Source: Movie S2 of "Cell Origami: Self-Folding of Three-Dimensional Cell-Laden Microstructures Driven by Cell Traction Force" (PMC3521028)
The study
The authors culture living cells across pairs of tiny flat plates on glass and ask whether, and under what conditions, the forces the cells exert can move the plates once these are free of the glass. Several cell types are compared.

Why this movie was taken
To see how plates behave when they carry primary rat cardiomyocytes. The plates are transparent parylene coated with fibronectin, and neighbouring plates are connected by a thin, flexible parylene joint. Under them is a gelatin layer that dissolves at 37°C, and the surrounding glass is coated with MPC polymer, which prevents cell adhesion. The image is transmitted light, apparently phase contrast; no fluorescent marker is mentioned, so colours are optical and not labels. Single panel; the first and last frames seem to show different fields, so there may be more than one clip. The frames are printed "speed: x1", apparently real-time playback; no clock is shown. A scale bar is drawn without a value (50 µm in the paper's figures, not stated for this movie).

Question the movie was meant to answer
What, if anything, do the jointed plates do over time when cardiomyocytes are cultured on them?

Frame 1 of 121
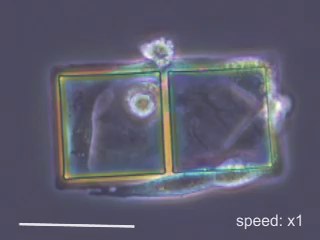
Primary rat cardiomyocytes are muscle cells that, in culture, typically depolarise spontaneously. Each action potential lets calcium in and releases more from the sarcoplasmic reticulum, so myosin pulls on sarcomeric actin and the cell shortens, then relaxes as calcium is pumped away, commonly about once a second. Integrins gripping fibronectin pass that force to the parylene. A cell pulling above the flexible joint should fold the plates toward each other, and relaxation plus the joint's elasticity should let them reopen. Steady traction from the non-muscle cytoskeleton, or from fibroblasts that often contaminate such cultures, would instead hold a constant fold, so rhythm is what would identify a heartbeat.

Here the cells are confined to the plate pair, as expected with MPC blocking the surrounding glass. Thin, spread cells appear to cover much of both plates, their margins showing as faint ridges, while thicker, elongated cells run along one long edge and across the end of the joint, well placed to pull on both plates. Two rounded, phase-bright cells, one on a plate and one beside the joint, are probably poorly attached or dying and contribute little force. Both plates look nearly square and lie almost flat, so the pair is open; one frame cannot show whether the cells are relaxed or the plates fully released.

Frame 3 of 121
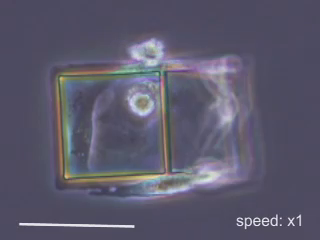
The cells have contracted and swung one plate up about the joint. The plate farther from the central rounded cell goes from flat and sharp to foreshortened and defocused within two frames, its outer edge pulled toward the joint, while its partner stays put. So the moving plate is free of the glass and the other is still held, probably by remaining gelatin or adhesion, and acts as the anchor. Glass lies beneath, so the free plate must be rising.

The elongated cell spanning the joint along the long edge looks shorter and drawn inward, although tilting contributes to that; it is a likely motor, perhaps with the spread cells. The rounded cell at the joint's end shifts toward the anchored plate, probably carried passively by its neighbours. Slow fibroblast traction would hardly act this abruptly at real-time speed, which favours a calcium-triggered cardiomyocyte twitch. Reopening and repetition would be needed to show a beat.

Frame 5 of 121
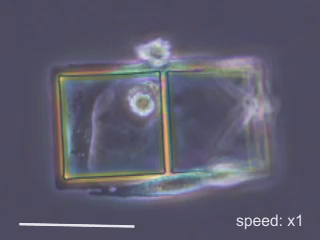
The cardiomyocytes are now relaxing and the free plate is swinging back down, so the fold was a twitch rather than sustained traction. The plate's outer edge moves only a little away from the joint at first, then much farther in the next step, as its margins come back toward focus. That slow start fits force fading near peak shortening. Underneath, SERCA pumps and the sodium-calcium exchanger are probably clearing calcium, so cross-bridges detach. Muscle cannot push, so the reopening is probably driven by elastic recoil of the bent joint and of the cells themselves.

The cell along the long edge lengthens across the joint, and the rounded cell at the joint's end moves back toward the free plate, as expected if both are mechanically coupled to the fold. A branched, spread cell near the free plate's outer margin rides outward with it, still attached. The anchored plate has not moved. The free plate's edge remains blurred and multiple, partly from motion, so full flattening is not yet shown, nor is a second beat.

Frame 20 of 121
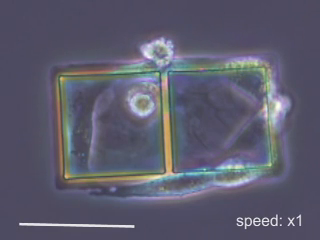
The cardiomyocytes have almost finished relaxing and enter a diastole-like rest. By frame 7 the free plate is nearly flat and sharp, its outer edge almost fully out from the joint. The edge then creeps outward by well under 1% of the plate's length over roughly the next six frames, and is essentially still through frame 20. Seen face-on, a nearly flat plate hardly changes its apparent length as it tilts, so this tiny creep could be the last several degrees of the fold opening. The pause lasts at least twice as long as the fold and main reopening together. Cytosolic calcium is probably low now, with tropomyosin again blocking myosin's sites on actin, while the membrane rests or drifts toward its next threshold; drag, elastic settling or a last trace of tension could each give the slow finish.

The cell along the long edge keeps its extended length across the joint, and the cell at the free plate's outer margin holds its place, its arms still spread over the plate. The adhesions therefore survived the twitch. No obvious fold lingers, so steady traction is too weak to bend the joint visibly, although a plate resting on the glass could hide small forces. This on-off pattern further favours muscle over fibroblast pulling, but rhythm still awaits a second twitch.

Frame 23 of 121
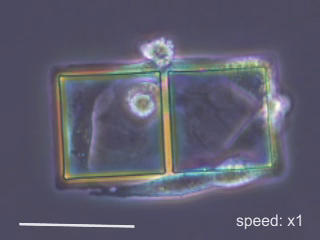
The cardiomyocytes remain at rest through frame 23. The free plate stays flat with a sharp outer edge, the cell along the long edge keeps its length across the joint, and the cell at the free plate's outer margin does not shift. Rest has now lasted about 16 frames, against roughly six for the fold and reopening, so these cells spend most of the observed time relaxed.

No slow inward creep of the plate precedes the next twitch, which argues against tension building gradually. Any drift of the membrane toward threshold would be electrical and invisible here, and calcium is probably still too low to engage many cross-bridges. The wait could reflect a slow spontaneous pacemaker or an irregular one; only the timing of further twitches can separate these.

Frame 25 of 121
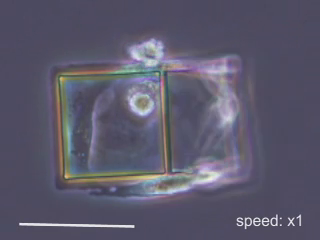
The cardiomyocytes have fired a second twitch, lifting the same plate about the joint while its partner stays anchored. This is the repetition that was missing, and it makes a heartbeat-like muscle rhythm much more likely than fibroblast traction. Most of the inward swing is complete by frame 24, where a faint trace of the resting position suggests frame blending across the onset. Frame 25 adds a smaller inward step, and the joint narrows as it bends.

The cell along the long edge shortens across the joint again, and the rounded cell at the joint's end is drawn toward the anchored plate. The branched cell rides inward, still attached. This abrupt rise from rest fits an action potential triggering sarcoplasmic reticulum calcium release, probably recruiting many sarcomeres nearly together; if several cells contribute, gap junctions could synchronise them.

Onsets are roughly 22 frames apart, but a single interval cannot establish regularity.

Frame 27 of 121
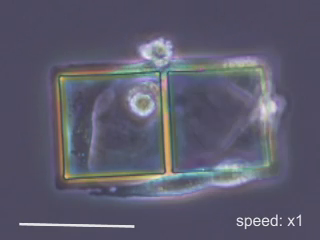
The cardiomyocytes are relaxing from their second twitch, and the free plate has swung most of the way down while its partner stays anchored. By frame 27 its outer edge lies far from the joint, though still slightly doubled, so final settling is not yet shown. The cell along the long edge lengthens across the joint, the rounded cell at its end returns toward the free plate, and the branched cell rides out with its arms spread, so attachment has survived another cycle.

Fold and near-complete reopening again take only a few frames, much like the first twitch. This repeatability suggests a stereotyped calcium transient: calcium is probably being cleared and cross-bridges detaching, while the bent joint and stretched elastic elements restore the shape. Frame 26 superimposes two plate positions, so frame blending may also have exaggerated the slow start I read into the first relaxation. A third onset is needed to test regularity.

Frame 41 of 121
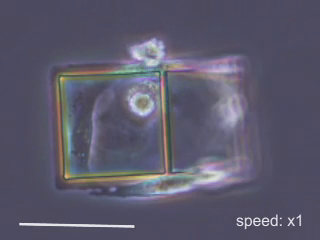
The cardiomyocytes have fired a third twitch, so this is repeated spontaneous beating, but the rhythm is uneven. After the second twitch they relaxed fully: the free plate is flat and sharp by frame 29 and stays so through frame 39. By frame 41 it is lifted again about the narrowed joint, with the long-edge cell shortened and the branched cell carried inward, still attached. The same plate moves and the same partner anchors it. The overlapping plate edges suggest it was moving or frames were blended, so the strength of this fold cannot be judged.

Onsets are now about 22 and then 16–17 frames apart, and mainly the rest was shortened. That points to variable triggering rather than slower relaxation: the membrane probably reached threshold sooner, or spontaneous sarcoplasmic reticulum calcium release helped it there. In other cultures, small groups of cardiomyocytes often beat less regularly than large coupled sheets, which average out such variation.

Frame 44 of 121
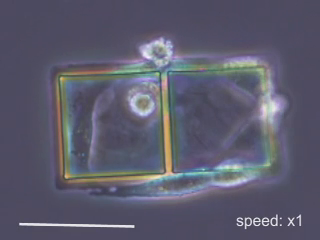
The cardiomyocytes are relaxing from their third twitch, and the free plate has swung nearly flat while its partner stays anchored. The plate only moves outward after frame 41, so peak shortening came at or before that frame. It opens a little by frame 42, then more quickly, and the joint widens as it straightens. By frame 44 the plate's margins are almost in focus, though its outer edge is still slightly blurred.

The long-edge cell lengthens, the rounded cell returns toward the free plate, and the branched cell's arms spread out again as it rides outward, still attached.

From onset to near-flat takes about four or five frames, much like the earlier twitches despite the shorter preceding rest. This supports variable triggering: calcium removal and cross-bridge detachment probably proceed at a similar pace each time, with elastic recoil of joint and cells reopening the pair.

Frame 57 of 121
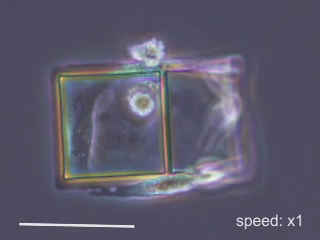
The cardiomyocytes rested fully and then fired a fourth twitch. The free plate was flat and sharp by frame 46 and stayed so through frame 55, with no inward creep. By frame 57 it is lifted about the narrowed joint, its margins defocused, while its partner stays anchored. The long-edge cell is shortened again, the rounded cell at the joint's end is drawn toward the anchored plate, and the branched cell is carried inward, still attached. The doubled plate edges may be motion or frame blending, so peak shortening cannot be judged.

Onsets three and four are about 15–17 frames apart, close to the previous interval, so my "uneven" verdict now rests mainly on the longer first interval. The trigger may be settling into a steadier rate, though two similar intervals could be chance. The abrupt rise from complete rest still fits an action potential setting off sarcoplasmic reticulum calcium release, with calcium probably cleared enough between beats to let the cells relax fully.

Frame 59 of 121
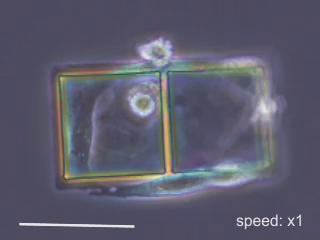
The cardiomyocytes are relaxing from their fourth twitch, and the free plate is swinging back down while its partner stays anchored. Because the plate moves only outward from frame 57, peak shortening came at or before that frame. The branched cell rides outward in both steps, still attached with its arms spreading again. The joint widens most clearly by frame 59, as the long-edge cell lengthens across it and the rounded cell returns toward the free plate. The outer edge is still doubled and soft, so full flattening is not yet shown.

Unlike in the first and third relaxations, outward travel is similar in the two steps, with only a slightly larger second one. The slow start therefore may depend on how frames sample or blend the peak, and is weak evidence for the time course of force decay. Underneath, falling calcium is probably letting cross-bridges detach, so elastic recoil of the joint and cells again overcomes the remaining pull.

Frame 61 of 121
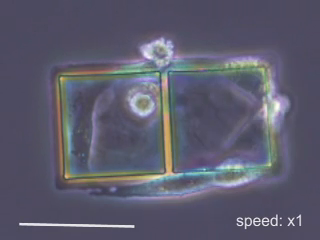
The cardiomyocytes have nearly finished relaxing from their fourth twitch. Most of the remaining opening occurs by frame 60, when the free plate's doubled outer edge resolves into a single, nearly sharp line; frame 61 adds only a very small further outward creep. In this face-on view such a creep could still represent several degrees of tilt, so the very end of relaxation is slow, as after the first twitch. The branched cell again sits across that edge with its arms extended, and the long-edge cell spans the straightened joint, so their attachments have survived another load cycle.

From onset between frames 55 and 56, the main twitch again lasts only about four or five frames, supporting a repeatable contraction-relaxation cycle. Cytosolic calcium has probably fallen far enough for most cross-bridges to detach, leaving too little active tension to bend the joint obviously.

The plate settles without a visible rebound. At this scale, drag from the medium should damp elastic recoil strongly, and the glass beneath may also stop the plate, so its flat position cannot prove that cell tension is zero.

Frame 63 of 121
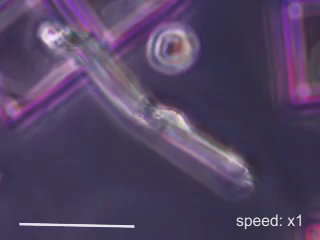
The first plate pair was still at rest in frame 62. The movie then cuts to another field, so the new posture is not something those cells did, and beat timing must restart here.

In this field, the cardiomyocytes appear to ride on a jointed pair that has come away from the glass and turned nearly edge-on. Two long, thin segments meet at a narrow, slightly kinked region, probably the joint, with a thicker cell bulging beside it. Neighbouring plates are out of focus, which suggests that this pair lies at a different height. Gelatin dissolution probably released it, although one end could still be held.

The pair is nearly straight, so the cells are not folding it strongly now; they may be between twitches. Cell material along one face could bend the joint toward that side on contraction, and without an anchor both plates could swing. The rounded cell nearby seems unattached to this pair. One frame cannot show whether these cells beat.

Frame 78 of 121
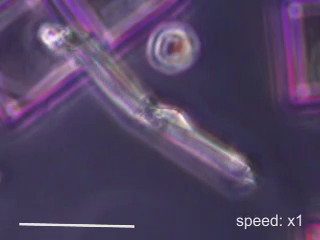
The cardiomyocytes on this released pair have twitched too, so the near-straight posture at frame 63 was rest. The joint is already bending by frame 64, reaches roughly 50° from straight by frame 65 and peaks slightly higher in frame 66, with both plates turning while the joint swings away. The pair closes toward the side with the bulging cell, so contractile cell material probably pulls along that face; the bulge itself need not be the motor. The neighbouring plates stay put, which argues against stage movement. The nearby rounded cell shifts very slightly after the retreating joint and returns as the pair reopens, so the folding plates probably drag liquid with them, or a fine tether links it to the pair. A current alone would be more likely to carry the whole pair along than to fold it about its joint.

Relaxation is slower than contraction: the pair has more than half reopened by frame 68 and most of the way by frame 71. The joint is close to its resting bend by about frame 73, and after that the pair mostly swings back as a unit, almost to its starting posture by frame 78. Calcium clearance and cross-bridge detachment probably let the joint and cells recoil. That last swing of both plates together suggests drag or a loose hold on the pair more than lingering tension across the joint, although slight rolling may distort the angles. The end carrying the bright, rounded cell shifts least, so it may be loosely held there.

Only one beat is visible here, so this pair's rhythm is unknown.

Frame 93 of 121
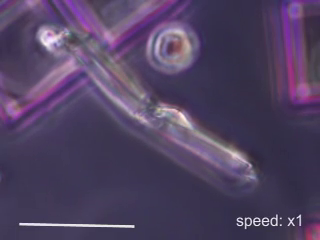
The cardiomyocytes on the released pair have fired a second twitch, so this pair also beats repeatedly. They are still at rest in frame 81. By frames 83–84 they have folded the joint to nearly 60° from straight, with both plates turning toward the same cell-bearing face and the joint swinging away. The onset comes about 18 frames after the previous one, within the first pair's range, though one interval cannot show regularity.

The bulging cell rides round with its plate and keeps much the same outline, so thinner cell material across the joint probably does much of the pulling. The nearby rounded cell again shifts slightly after the retreating joint and comes back, repeating with the beat.

Relaxation is again slower than contraction: the fold is still about 45–50° in frame 85 and is mostly gone by frame 88. By frame 93 the joint itself is back to its resting bend, although the pair as a whole sits turned by a couple of degrees. The slow end of this reopening therefore probably owes more to drag or loose holding of the pair than to cross-bridge tension lingering at the joint. With no glass visibly stopping these plates, the slight resting bend may reflect standing cell tension, or a set in the joint.

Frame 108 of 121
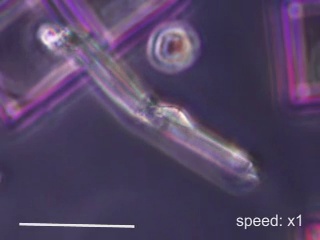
The cardiomyocytes on the released pair have fired a third twitch, so their contractions are now clearly recurrent. The pair is still near its resting posture in frame 95 and is already folding in frame 96. By frame 98 the joint is folded roughly 60° from straight toward the same cell-bearing face, about as far as before. The onset comes about 14 frames after the last, against about 18 for the previous interval, so this beat came early by roughly a fifth and the rhythm is uneven here too. The similar fold despite the shorter wait suggests that sarcoplasmic reticulum calcium stores had largely refilled, although peak shortening may fall between the frames.

Relaxation again starts fast and ends slowly: well over half the fold is gone by frame 101, then the plates ease out through frame 105. By frame 108 the pair is back almost exactly to its frame 93 posture, so cell attachments and joint show no visible slip or cumulative folding. That repeated endpoint supports the slight residual bend being this pair's resting shape, though standing cell tension may help hold it.

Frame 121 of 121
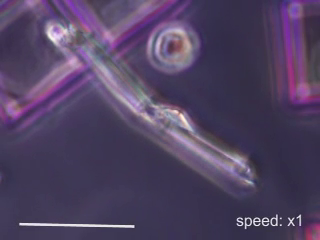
The cardiomyocytes on the released pair are resting, with no further twitch before the movie ends. Their last contraction began at frame 96, so at least 25 frames have passed since that onset, longer than this pair's two earlier beat intervals of about 18 and 14 frames. No fold appears in any frame of this stretch, so a full-sized beat was not missed. The uneven triggering continues: membrane potential or sarcoplasmic reticulum release has probably not reached threshold again, although permanent arrest cannot be inferred.

The pair shifts slightly by frame 110 and wavers afterward, and the plate bearing the bulging cell later presents a narrower face, while the joint keeps nearly the same bend. This is probably drift and rolling of a loosely held pair rather than contraction, so the resting bend is reproducible but the pair's orientation is not fixed.

Across both fields, these cells fold the joint repeatedly and briefly, and the plates reopen as the cells relax, which is cardiac-muscle behaviour rather than steady traction.

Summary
Primary rat cardiomyocytes grip the fibronectin-coated plates and span the flexible joint, so each spontaneous contraction bends it. Calcium-triggered actomyosin shortening probably supplies the force; as calcium is cleared, elastic recoil of joint and cells probably reopens the plates. Neither calcium nor voltage is imaged.

In the first field (frames 1–62), one plate is held and the other swings up. Four twitches begin at about frames 1–2, 23–24, 39–40 and 55–56. Each lasts about four to six frames, followed by a very small outward creep, and the plate lies flat or nearly flat between them (frames 7–23, 29–39, 46–55 and 61–62).

From frame 63, a different pair, seen nearly edge-on and largely free of the glass, folds toward its cell-bearing face. Twitches begin at frames 64, 82 and 96, peaking at about 55–60° from straight two frames later. Reopening starts fast and ends slowly; at the end the joint is already near its resting bend and the pair mostly swings back as a unit. A nearby rounded cell shifts slightly with each fold, so the plates probably move liquid around them. No further twitch appears by frame 121, only slight drift or rolling. Attachments survive every visible cycle.

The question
The jointed plates fold and reopen repeatedly while carrying cardiomyocytes. The movie answers this clearly for two pairs. In the first, the fold at frame 3, flat rest through frame 23, and renewed folds at frames 24–25, 41 and 57 show recurrence; frames 44 and 61 show reopening. In the second, near-straight frame 63 contrasts with folds at frames 65, 83 and 98, with recovery by frame 108. Brief, reversible folding fits heartbeat-like contraction rather than steady traction. In the paper's Movie S1, described as folding by cell traction, folded plates stay folded to the end without reopening. The movie only partly answers how regular or lasting the beating is, and it does not measure force, show which cells pull, or include a cell-free control.

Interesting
1. Beat timing varies: about 22, then 16–17, then 16 frames in the first pair; 18, then 14, then at least 25 without a beat in the second. Small cell groups may have unstable pacemaking: a model of coupled cardiomyocytes predicts that fluctuation falls as cell number rises (PMC5684290), although primary mouse clusters were not always steadier than single cells (PMC8178324). Confidence is moderate, given few beats. Longer recordings with calcium or voltage imaging, with and without gap-junction block, would test this.

2. The released pair seems to reopen more slowly, with a longer tail, than the anchored pair, but the viewing angle may explain much of this. Edge-on, every degree is visible; face-on, the last several degrees barely change the plate's outline, and the first pair's edge does keep creeping outward after it looks flat. A real difference is therefore unproven. Drag is a plausible cause of the slow finish in both. Imaging the same pair from both directions, with calcium recorded and medium viscosity varied, would separate these.

3. The bulging cell keeps much the same outline during folding, so thinner cells across the joint may be the main motor. Confidence is low because the view is edge-on. Sarcomere labelling, then laser ablation of individual cells, could identify the motor.

